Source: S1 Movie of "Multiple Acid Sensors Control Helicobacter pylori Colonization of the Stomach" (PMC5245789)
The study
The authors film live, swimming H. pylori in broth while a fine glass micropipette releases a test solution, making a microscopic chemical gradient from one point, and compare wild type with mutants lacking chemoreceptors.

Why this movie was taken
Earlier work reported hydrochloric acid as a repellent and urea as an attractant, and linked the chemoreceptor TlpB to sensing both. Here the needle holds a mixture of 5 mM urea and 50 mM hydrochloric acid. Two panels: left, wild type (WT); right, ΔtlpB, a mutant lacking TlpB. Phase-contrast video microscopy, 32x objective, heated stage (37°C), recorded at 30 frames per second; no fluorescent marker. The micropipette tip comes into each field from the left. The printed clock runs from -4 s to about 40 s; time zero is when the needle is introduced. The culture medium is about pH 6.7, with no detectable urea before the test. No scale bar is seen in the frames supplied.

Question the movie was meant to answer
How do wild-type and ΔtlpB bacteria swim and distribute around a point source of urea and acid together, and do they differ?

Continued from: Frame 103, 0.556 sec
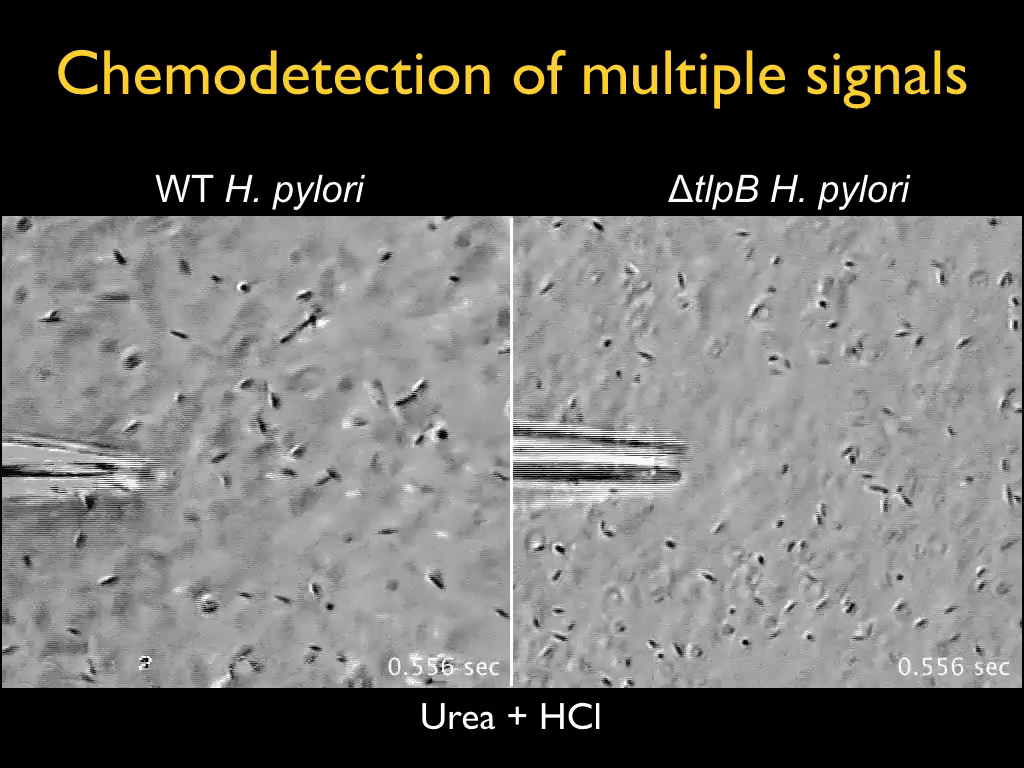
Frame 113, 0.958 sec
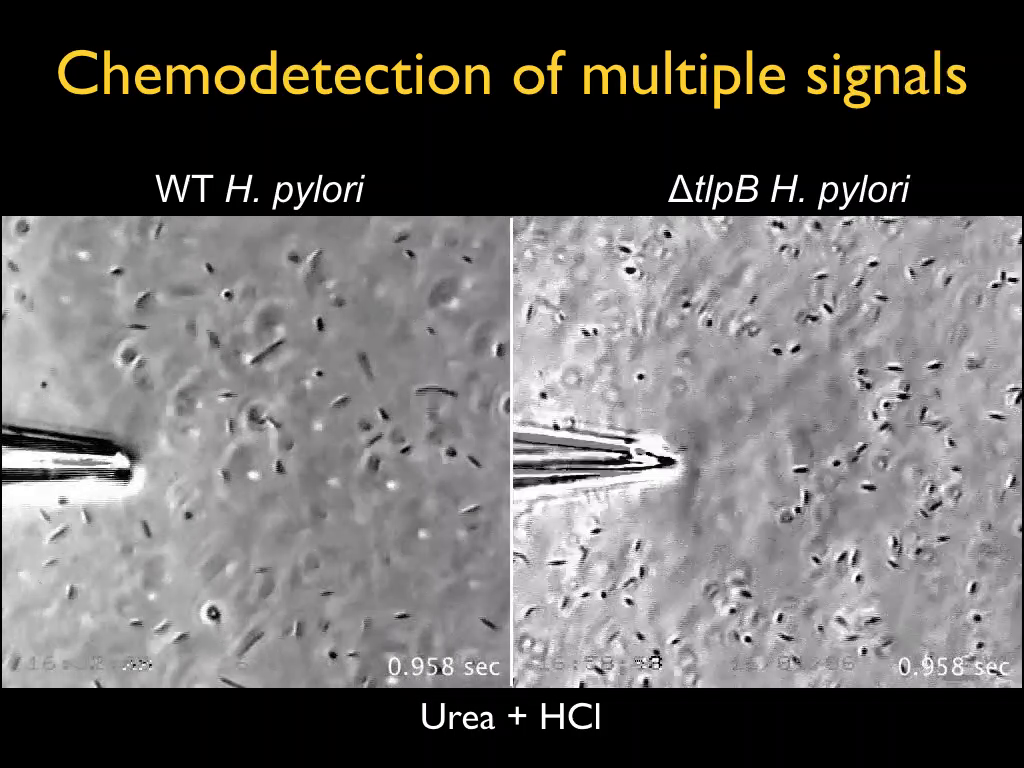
Neither strain shows a clear chemotactic redistribution yet, although about 0.4 s is enough for a typical swimmer to travel several body lengths. In wild type, the widened gap ahead of the needle forms largely because the tip draws back and then almost stops. Short rods remain beyond it, and a few just below it change place only slightly while one edges away, so acid has not caused a general flight. Because bacteria compare concentrations over time, the withdrawal may itself have made urea and acid fall for the nearest cells, confusing any early response.

ΔtlpB rods still leave the zone just ahead of their tip sparse, while cells farther out remain scattered and variously oriented. Many mutant cells darken abruptly in the final 0.07 s, too fast and widespread for arrivals, so altered focus or contrast probably explains the apparent increase. The empty zone therefore remains a starting difference and not evidence of repulsion, and TlpB's contribution is still unresolved.

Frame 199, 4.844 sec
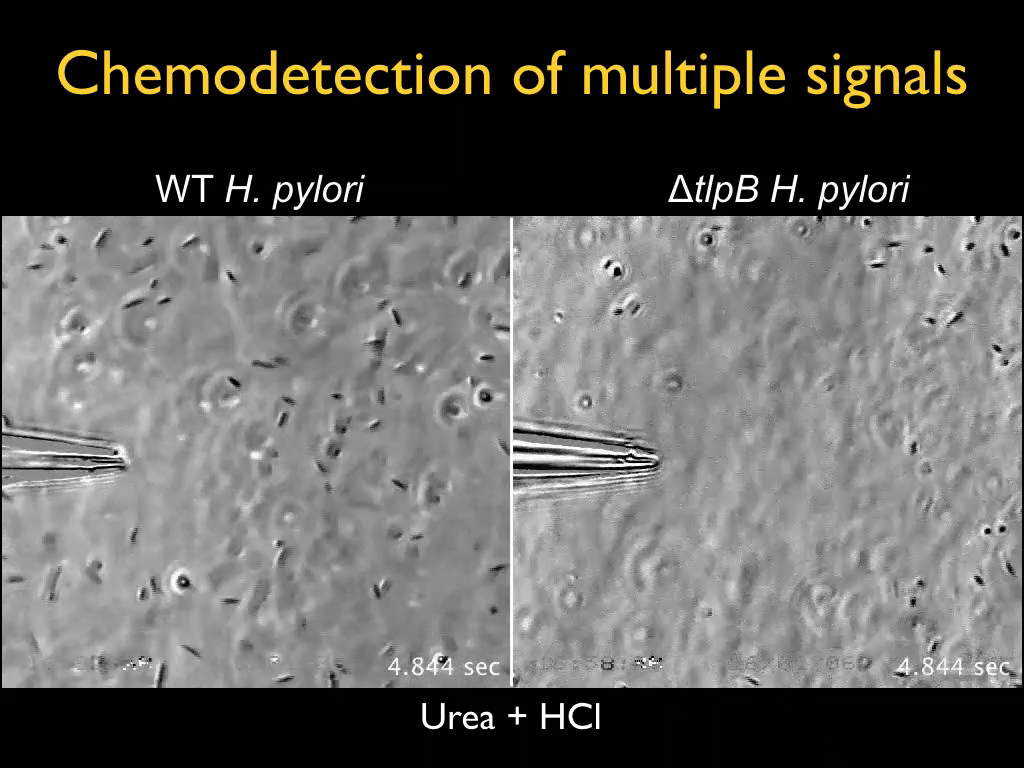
ΔtlpB cells now leave a broad region around the urea-acid source, while wild-type cells keep swimming at moderate distance from theirs. Fewer than half of the mutant cells visible at about 1 s remain, and the loss is steepest over the first few seconds, until few sharp cells are left except toward the far side and the margins. Clearing continues with the tip steady and sharp, so it is not only the earlier focus change. One cell drifts up to the tip at about 2.5 s, passes it and moves off, so entry is possible but rare.

This fits repulsion by acid: without TlpB, other receptors probably still sense it, raising reversals on approach, with no urea attraction to offset it. In the study's acid-only film (a stronger, 100 mM source), ΔtlpB empties just as fast, while cells without the signalling adaptor CheW stay spread around the needle, so expelled fluid alone is an unlikely cause.

Wild-type numbers barely change. Rods still spread ahead of the tip beyond a small gap, neither fleeing nor tightly clustering. TlpB-dependent urea sensing probably offsets acid repulsion.

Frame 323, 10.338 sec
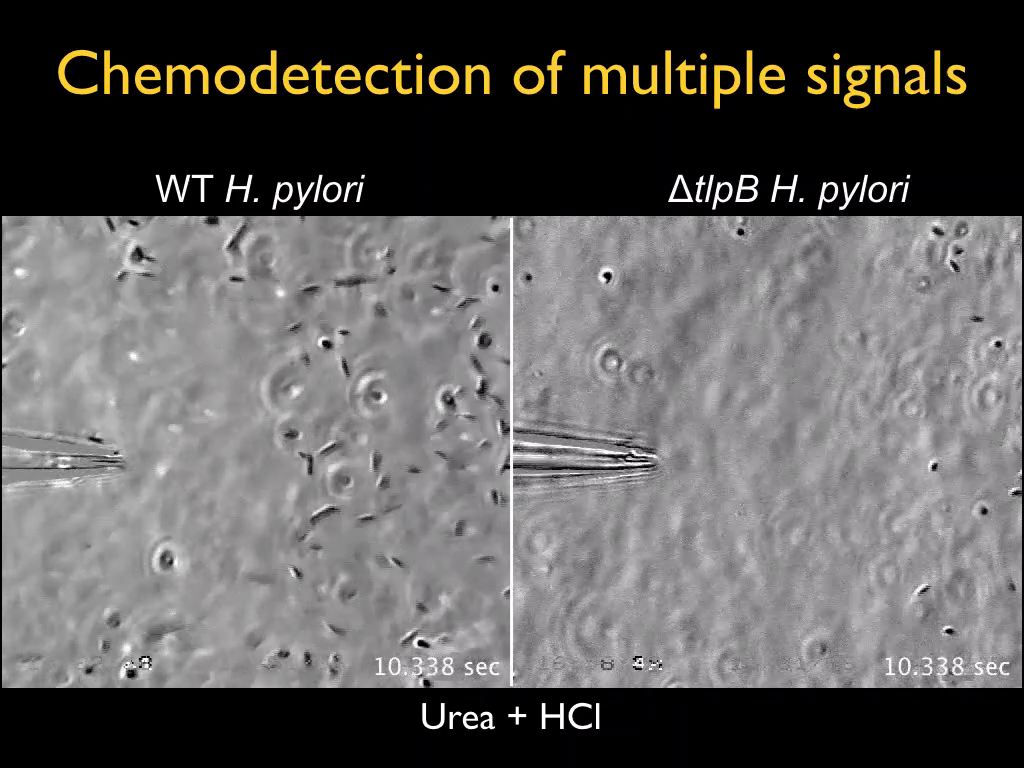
ΔtlpB cells continue to avoid the urea-acid source, falling to about a quarter of their starting number in view, and wild-type cells now also keep clear of the zone nearest theirs while remaining abundant just beyond it. In wild type, rods thin out beside the needle and the gap ahead of the tip widens to roughly 55 to 60 µm, but many cells keep changing place and orientation at its outer edge. Close in, acid probably dominates, whereas farther out buffering weakens it and TlpB-sensed urea may hold cells nearby. On the far side of the field, wild-type cells are starting to become denser than before the needle came.

The mutant's few remaining sharp cells lie mostly toward the far side and margins. One rod reaches the tip but is soon gone, so occasional runs still enter the zone.

Slow, out-of-focus cells in both panels mostly drift at about 1 µm per second toward the needle side, even edging nearer the tip in wild type. That argues against a strong outward jet causing the clearing and favours active avoidance, though reversals are not resolved here and escape from focus remains possible.

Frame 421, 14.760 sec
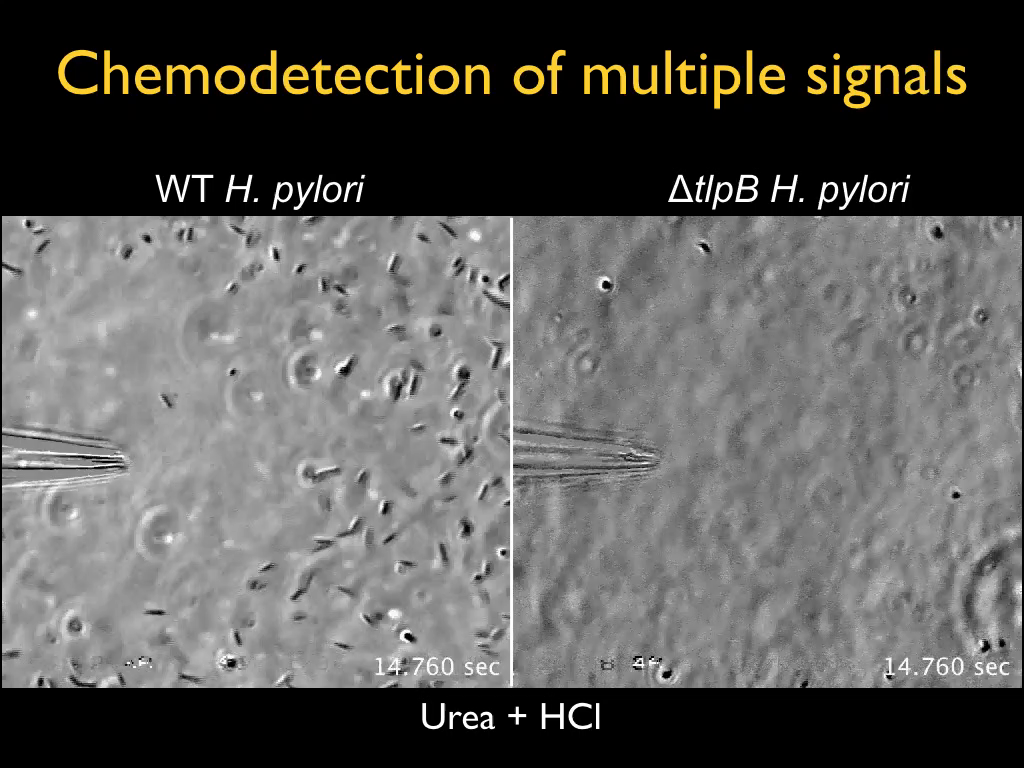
Wild-type cells now seem to hold a working distance from the urea-acid source and are gathering beyond it. The gap ahead of the tip, roughly 55 to 60 µm, hardly changes, and many rods keep turning over along its outer edge, which curves from above the needle around to below it. Beyond that edge about one and a half times as many rods are visible as before the needle entered. A boundary that holds while individuals keep moving suggests a balance: cells that stray inward, like the lone rod ahead of the tip, probably meet acid, while urea sensed through TlpB may hold others nearby and draw more in.

ΔtlpB cells remain nearly absent around their source. One rod appears within about 25 µm of the tip mid-interval but does not stay. Acid avoidance therefore probably does not need TlpB; in the study's acid-only film, a mutant lacking both TlpA and TlpD does not flee, and TlpD's part in acid repulsion is reported elsewhere (PMC6715182). Rings there show that some of this loss is escape from focus.

A wild-type out-of-focus cell drifts well toward the needle side while rods keep their distance, strengthening the case for active avoidance over outward flow, at least at its depth.

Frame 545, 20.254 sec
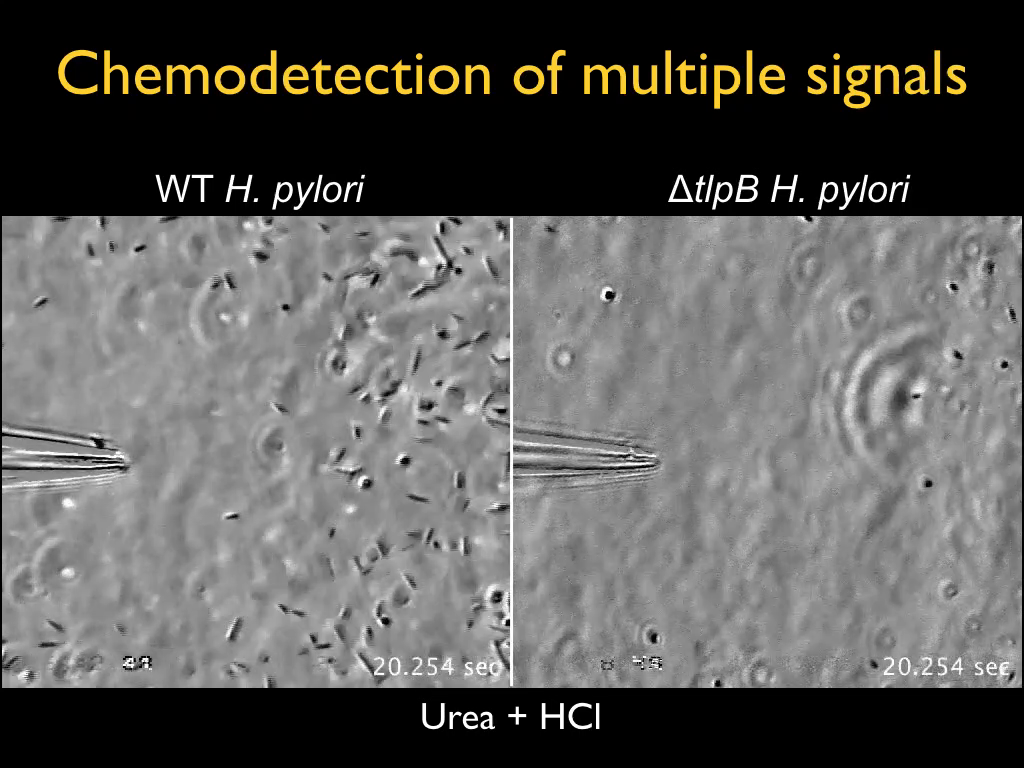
Wild-type cells keep gathering beyond a gap whose edge eases slightly outward. Rods thin out below and ahead of the tip, moving the edge by perhaps 5 µm, while the far part of the field holds about 1.7 times its number before the needle. The spreading gradient could do both: acid gradually uses up the broth's buffer, pushing the balance point outward, while urea sensed through TlpB may keep drawing cells toward it. The edge is porous. A dark body creeps along the needle to just behind the tip, at unknown depth, and a rod in the gap barely moves over the last second or two. If that is one cell, acid may have slowed it.

ΔtlpB cells stay nearly absent around their source, with only a few dark cells toward the far side and no return.

Out-of-focus objects in both panels drift slowly toward the needle side, including a large one in the mutant panel. This weakens outward flow as the cause of either clearing, at least at their depths, and favours avoidance by swimming. The same drift brings no build-up of mutants, so it alone does not explain the wild-type gathering. Urea's role remains inferred without a urea-only comparison.

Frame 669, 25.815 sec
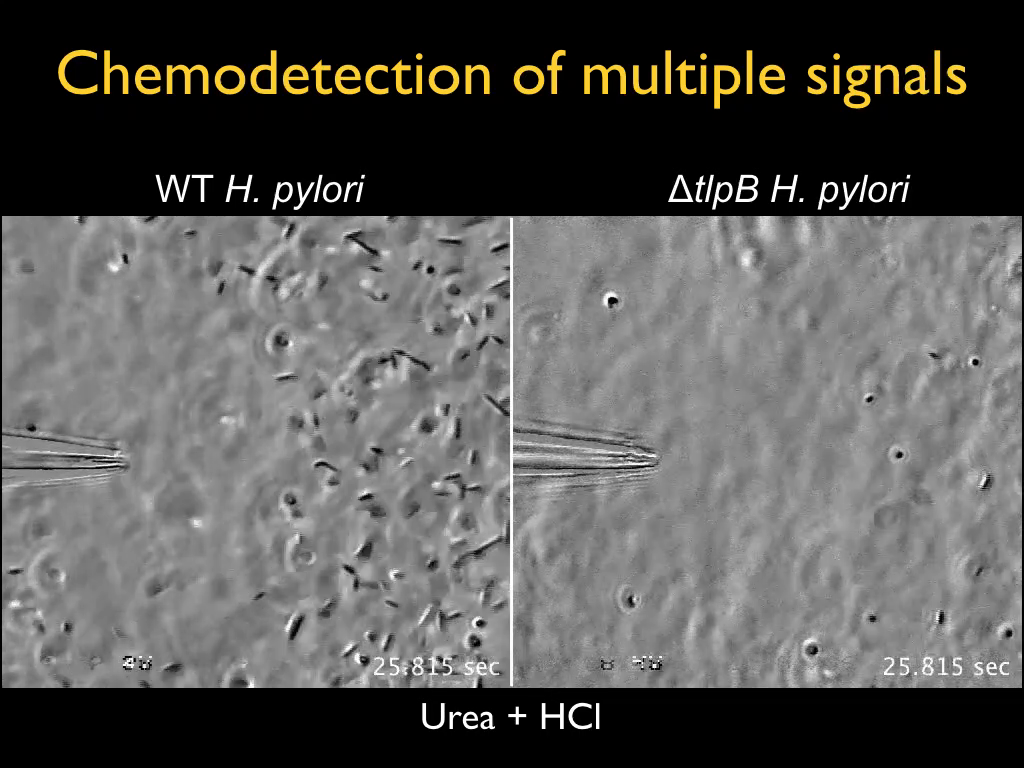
Wild-type cells now hold an outer edge about 60 µm from the urea-acid source that fluctuates without moving clearly, while the crowd beyond it keeps thickening: nearly twice as many rods are visible there as before the needle. Short rods keep turning over, as a balance between acid avoidance and TlpB-dependent urea attraction would predict. Incursions are brief: a rod in the cleared area above the needle is present for about a second, in a new orientation, then gone.

Slow bodies show what the fluid does. A dark wild-type cell drifts steadily inward across the edge at about 3 µm per second, and several dot-like ΔtlpB cells creep toward the needle side at 1 to 2, probably carried by a weak current. Swimming wild-type rods, several times faster, thus keep their distance despite that drift, further favouring active avoidance.

ΔtlpB cells remain nearly absent around their source. Slightly more are visible toward the far side, but several are these slow drifters, so this is not a chemotactic return. They could be end-on, rounded or acid-impaired. A few blurred, comb-edged cells suggest that some mutants still swim.

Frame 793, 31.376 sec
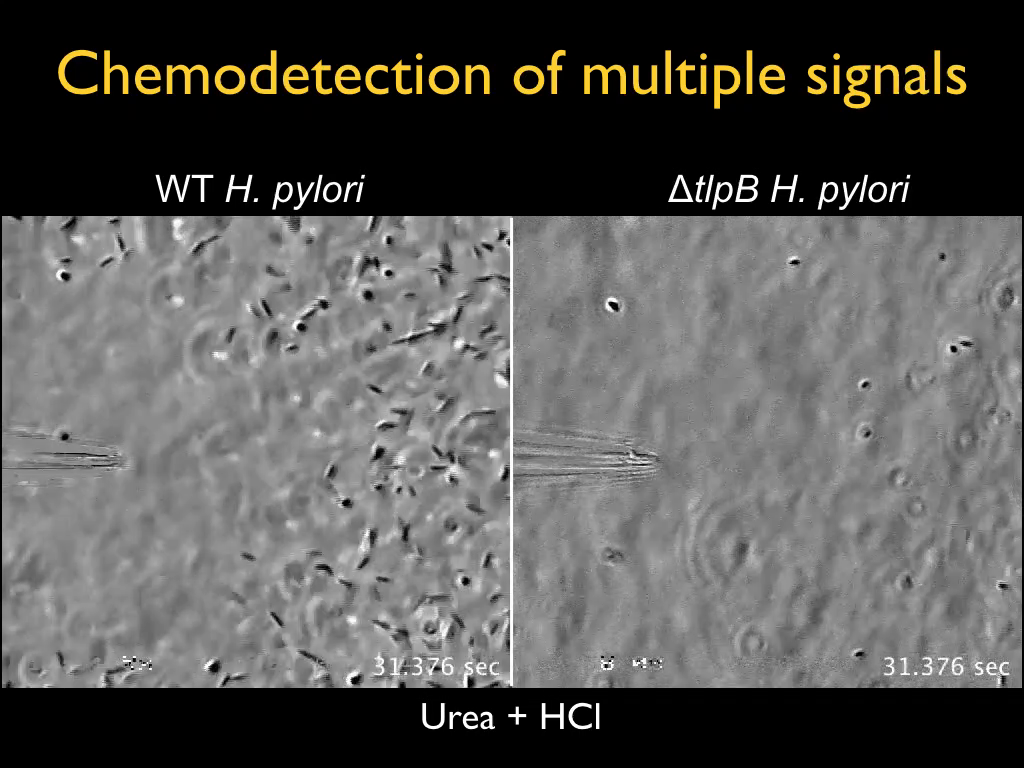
Wild-type cells keep a standing distance from the urea-acid source and pack more tightly beyond it. The inner fringe of the crowd empties: rods become sparse ahead of the tip near 28.6 s, then are plentiful at the far side of the gap by 30.4 s, where more than twice as many are visible as before the needle. The edge itself shifts by only a few micrometres. This turnover fits a balance that each cell keeps re-testing: inward runs probably meet acid and end in reversal, while TlpB-sensed urea may keep cells from dispersing and bring in others. The crowd gains more cells than the cleared zone has lost, so it is not merely made of displaced ones.

ΔtlpB cells make no return to their source. The few dots toward the far side creep slowly toward the needle side, largely in step, and several blur into rings, so they are probably carried passively. A few short rods still appear near the far margin.

In wild type, a dark body over the needle shaft creeps toward the tip at about 2 µm per second, opposite to the drift seen ahead of it. The current is therefore not uniform, unless this body moves itself.

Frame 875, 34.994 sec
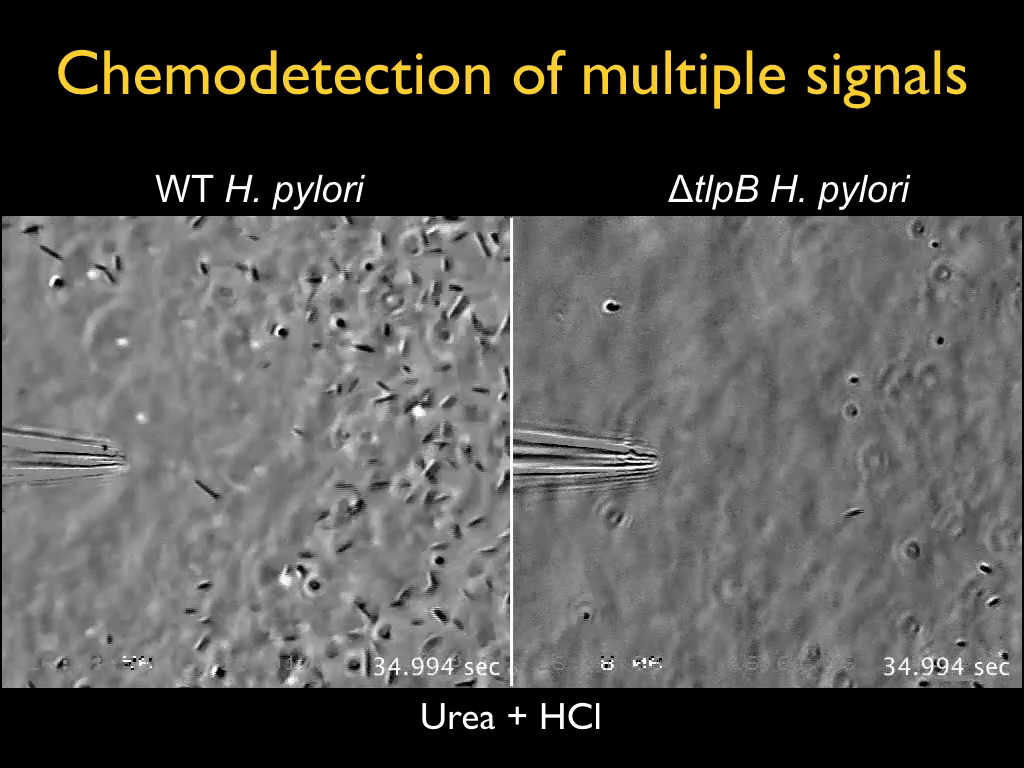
Wild-type cells still keep their distance from the urea-acid source, but one long rod tests that boundary. What is probably the same cell leaves the crowd's edge at about 33.1 s, crosses into the gap at nearly 30 µm per second, and approaches the tip in shorter steps, turning as it goes. Weakening propulsion by acid could explain the slowing, though high drag or turning might too. It has not reversed by 35 s, so my suggestion that inward runs end in reversal does not yet hold for this cell. Other rods keep turning over in a crowd that remains more than twice as dense as before the needle, with no clear net shift of its edge.

ΔtlpB cells have not returned around their source. A comb-edged short rod appears partway between tip and far side, and a few more lie near the far margin, consistent with some mutants still swimming.

Most slow bodies still creep toward the needle side, but one in wild type edges inward and then back out, so the current is weak and locally variable and explains neither clearing.

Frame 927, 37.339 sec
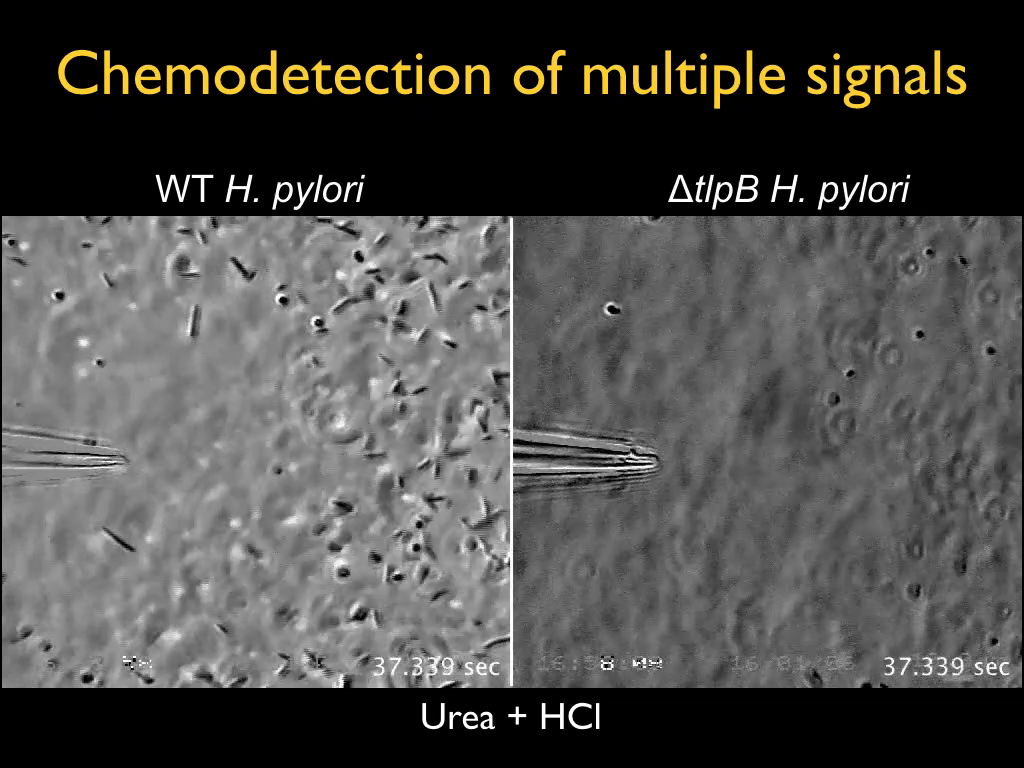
Acid has not disabled the wild-type rod that was probing the gap: the long cell swims out again. It slows to about 6 µm per second roughly 20 µm from the tip while swinging round, then speeds up after about 36.4 s and leaves past the needle's upper side at nearly 50 µm per second, faster than it came in. That recovery weakens my suggestion of failing propulsion as more than a brief effect. A motor switch fits better: *H. pylori* swims faster with its flagella turning counterclockwise than clockwise (PMC7834020), although the switch itself is not resolved here. It leaves on a new line, so a simple back-up reversal is not shown.

A second long wild-type rod enters from the lower margin and is now just below the tip, so incursions recur. Short rods mostly keep their distance, as the acid-urea balance would predict. Their apparent thinning in the last half second coincides with an image change in both panels and is not clear dispersal.

ΔtlpB cells still do not return. One enters the cleared area at about 35.8 s, slows, then blurs into rings and disappears, which again shows that some leave focus.

